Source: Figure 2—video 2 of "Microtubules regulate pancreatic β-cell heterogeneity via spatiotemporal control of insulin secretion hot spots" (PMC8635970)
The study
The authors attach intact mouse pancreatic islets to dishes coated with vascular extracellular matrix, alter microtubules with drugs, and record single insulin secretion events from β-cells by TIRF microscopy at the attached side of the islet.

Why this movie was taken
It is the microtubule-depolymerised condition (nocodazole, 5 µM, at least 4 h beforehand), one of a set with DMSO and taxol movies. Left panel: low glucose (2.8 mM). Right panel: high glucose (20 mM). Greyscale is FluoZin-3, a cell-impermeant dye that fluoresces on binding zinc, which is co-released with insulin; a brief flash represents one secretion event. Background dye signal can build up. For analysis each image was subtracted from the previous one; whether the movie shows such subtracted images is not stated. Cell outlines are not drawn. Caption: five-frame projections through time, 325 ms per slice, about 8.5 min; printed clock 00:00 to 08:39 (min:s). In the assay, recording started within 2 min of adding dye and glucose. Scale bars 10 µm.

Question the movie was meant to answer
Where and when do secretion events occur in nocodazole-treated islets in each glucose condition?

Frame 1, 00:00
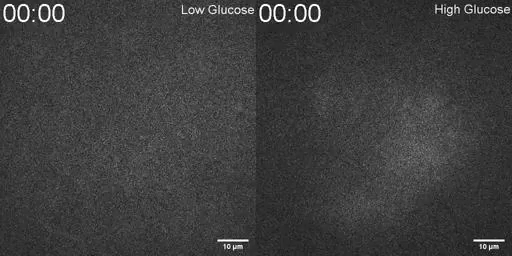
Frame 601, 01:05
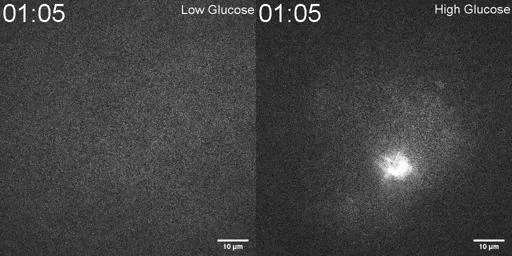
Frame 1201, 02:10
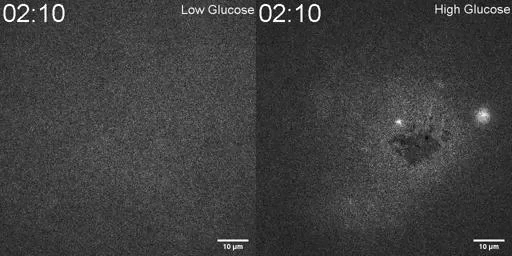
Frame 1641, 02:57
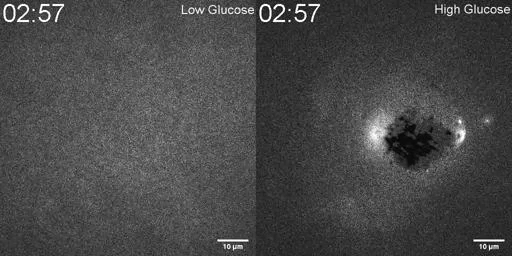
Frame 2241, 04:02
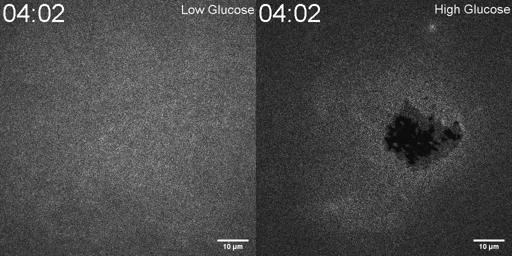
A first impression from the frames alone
The dark area starts at the site of one very compact flash. Seen: a point-like FluoZin-3 flash at 01:14 is tighter than most flashes. By 01:29 to 01:44 the first dark speck lies at the same place, within about 1 µm by eye. A blacker dot persists there at 01:58, 02:10 and 02:13 while the dark area grows around it. The much larger 01:05 flare lay roughly 10 µm or more away and left no dark spot in the sampled views. Inference: saturation may start at one persistent source, such as a leaky or dying cell, a crevice that traps zinc, or an intensely stained fragment, rather than where most zinc was released. A plain alternative is that the brightest pixels simply approached the detector limit first, with the compact flash as their last large fluctuation.

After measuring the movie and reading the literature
Dark area is camera overload, not a flash
The dark patch in this insulin-secretion movie began about ten seconds before, and about a micrometre away from, the small flash suspected of starting it, at one of the places that glowed brightest from the first frames, as expected if slowly rising dye background overloaded the camera there first.

The direct test, raw unsubtracted brightness, cannot be run, so saturation stays an inference. What can be tested goes against the proposal that the dark area in this one nocodazole, high-glucose islet began at the compact 01:14 flash.

The flash is real, about 0.5 µm in sigma; a tenth of 57 bright early events are as narrow. The first dark speck lies close by. But the speck is already visible at frames 625, 665 and 681, before the flash at 689. Relative to its surroundings it held 1.145 for 520 frames, then fell to 0.995, 0.898 and 0.796, all before the flash, and was 0.839 after it. Against 8,100 pixels that fall was extreme, while the change across the flash was ordinary. The centres are 1.3 µm apart, with drift of at most 0.2 µm.

The processing explains the darkness. Consecutive images were subtracted and five differences max-projected, so background grey mostly reports fluctuation. Fluctuation grows with brightness until counts reach a ceiling, then vanishes (toy model). Here 500 of the 500 brightest early pixels went dark, and 321 of 321 sampled dark pixels first brightened. The darkest core varies by about one grey level. The speck was bright from the first frame.

Some measurements fit less neatly. Twenty-seven pixels were brighter early than the speck yet darkened after it, five of them adjacent; the broad glow peaks 4 µm away. Something small, a crevice, debris or uneven optics, may favour this point; nothing identifies it.

Three of six panels in the Figure 2 videos darken: this one, DMSO low glucose and taxol high glucose. Darkening is therefore not confined to nocodazole or high glucose in these panels. In the other two it is partial: fluctuation falls but does not vanish, only 26 and 2 of the 100 brightest pixels darken, and onset order follows glow weakly in DMSO (-0.17). Two shorter KCl-plus-glucose movies show no hole.

None of 28 bright central events left clear lasting dimming. Only about 37% of projections were sampled, so an earlier unseen event at the speck remains possible.

The paper mentions dye background buildup limiting late detection; the figures and supplements examined do not describe the dark area. Events inside it could go uncounted (inference). This is an imaging artefact.

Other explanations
(1) The 01:14 flash started the dark area. Against: speck dark before it, 1.3 µm offset, no step. About 1%.
(2) An earlier unsampled event at the speck, about 00:55-01:05, trapped zinc. For: the drop runs over frames about 561-680; about 37% of projections sampled; a flash at 00:48 (frame 449) lies about 3 µm away. Against: the decline is gradual and the spot was bright from frame 1; 28 of 28 bright central events before frame 1000 have after/before ratios of 0.91-1.10. The lowest, 0.91, is at (428,144), frame 841, where the dark area was already spreading. About 4%.
(3) A fixed structure (dye-filled crevice, dead-cell fragment, debris) lifts local background there. For: stable excess from frame 1, a bright streak nearby, and the speck darkening ahead of slightly brighter pixels. Against: nothing identifies it, and no dead-cell dye was used in this movie. Compatible with saturation; about 35% as the source of the local excess, against uneven optics or pixel gain.
(4) Real loss of dye or detachment. Against: brightening before darkening in 321 of 321 sampled pixels and SD about 1 in the darkest core, versus 5-6 in the dimmest unsaturated areas. About 3%.
(5) Dead camera pixel. Against: bright and fluctuating for the first minute. Under 1%.

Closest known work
Nearest: PMC8635970 (source, opened): same recording, reports background buildup limiting late detection; does not describe clipping. PMC8443689 (opened by keyword): EMCCD mean-variance calibration; says well-capacity saturation is outside its model and sets light below saturation to avoid full-well artifacts; same principle, no subtracted secretion movies. PMC12585066 (opened by keyword): sCMOS mean-variance gain; no saturation case. PMC10632159 (opened by keyword): same assay family; passages returned do not discuss saturation. PMC10250740 (not opened; search entry only): hot-spot review. Left as new: only the note that clipping turns the brightest part of this islet black; no biology.

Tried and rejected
Step at the flash in speck and flash pixels: none. Other bright events leaving lasting dimming: 0 of 28 clear. Drift: 0.5 px at most. Exactly repeated sampled frames: none. Figure 4-video 2 as a second sampling of the speck: its field does not visibly contain it. A low-threshold event census gave 1,036 detections inflated by clock text and whole-frame brightness changes, so only bright central events were used. In Figure 8-videos 2 and 3 the automatic dark-pixel test returned 39, 74, 981 and 82 pixels, but the median images show no hole; I attribute these to printed text and, in the 981-pixel panel, to overall dimming (38.7 to 32.0), not individually verified. My draft called the DMSO darkening equivalent; its onset order and remaining fluctuation are weaker evidence and are now stated. Frame 685 is not in the decoded set; 681 and 689 bracket it. Not runnable: raw intensity, dead-cell dye, lower gain.

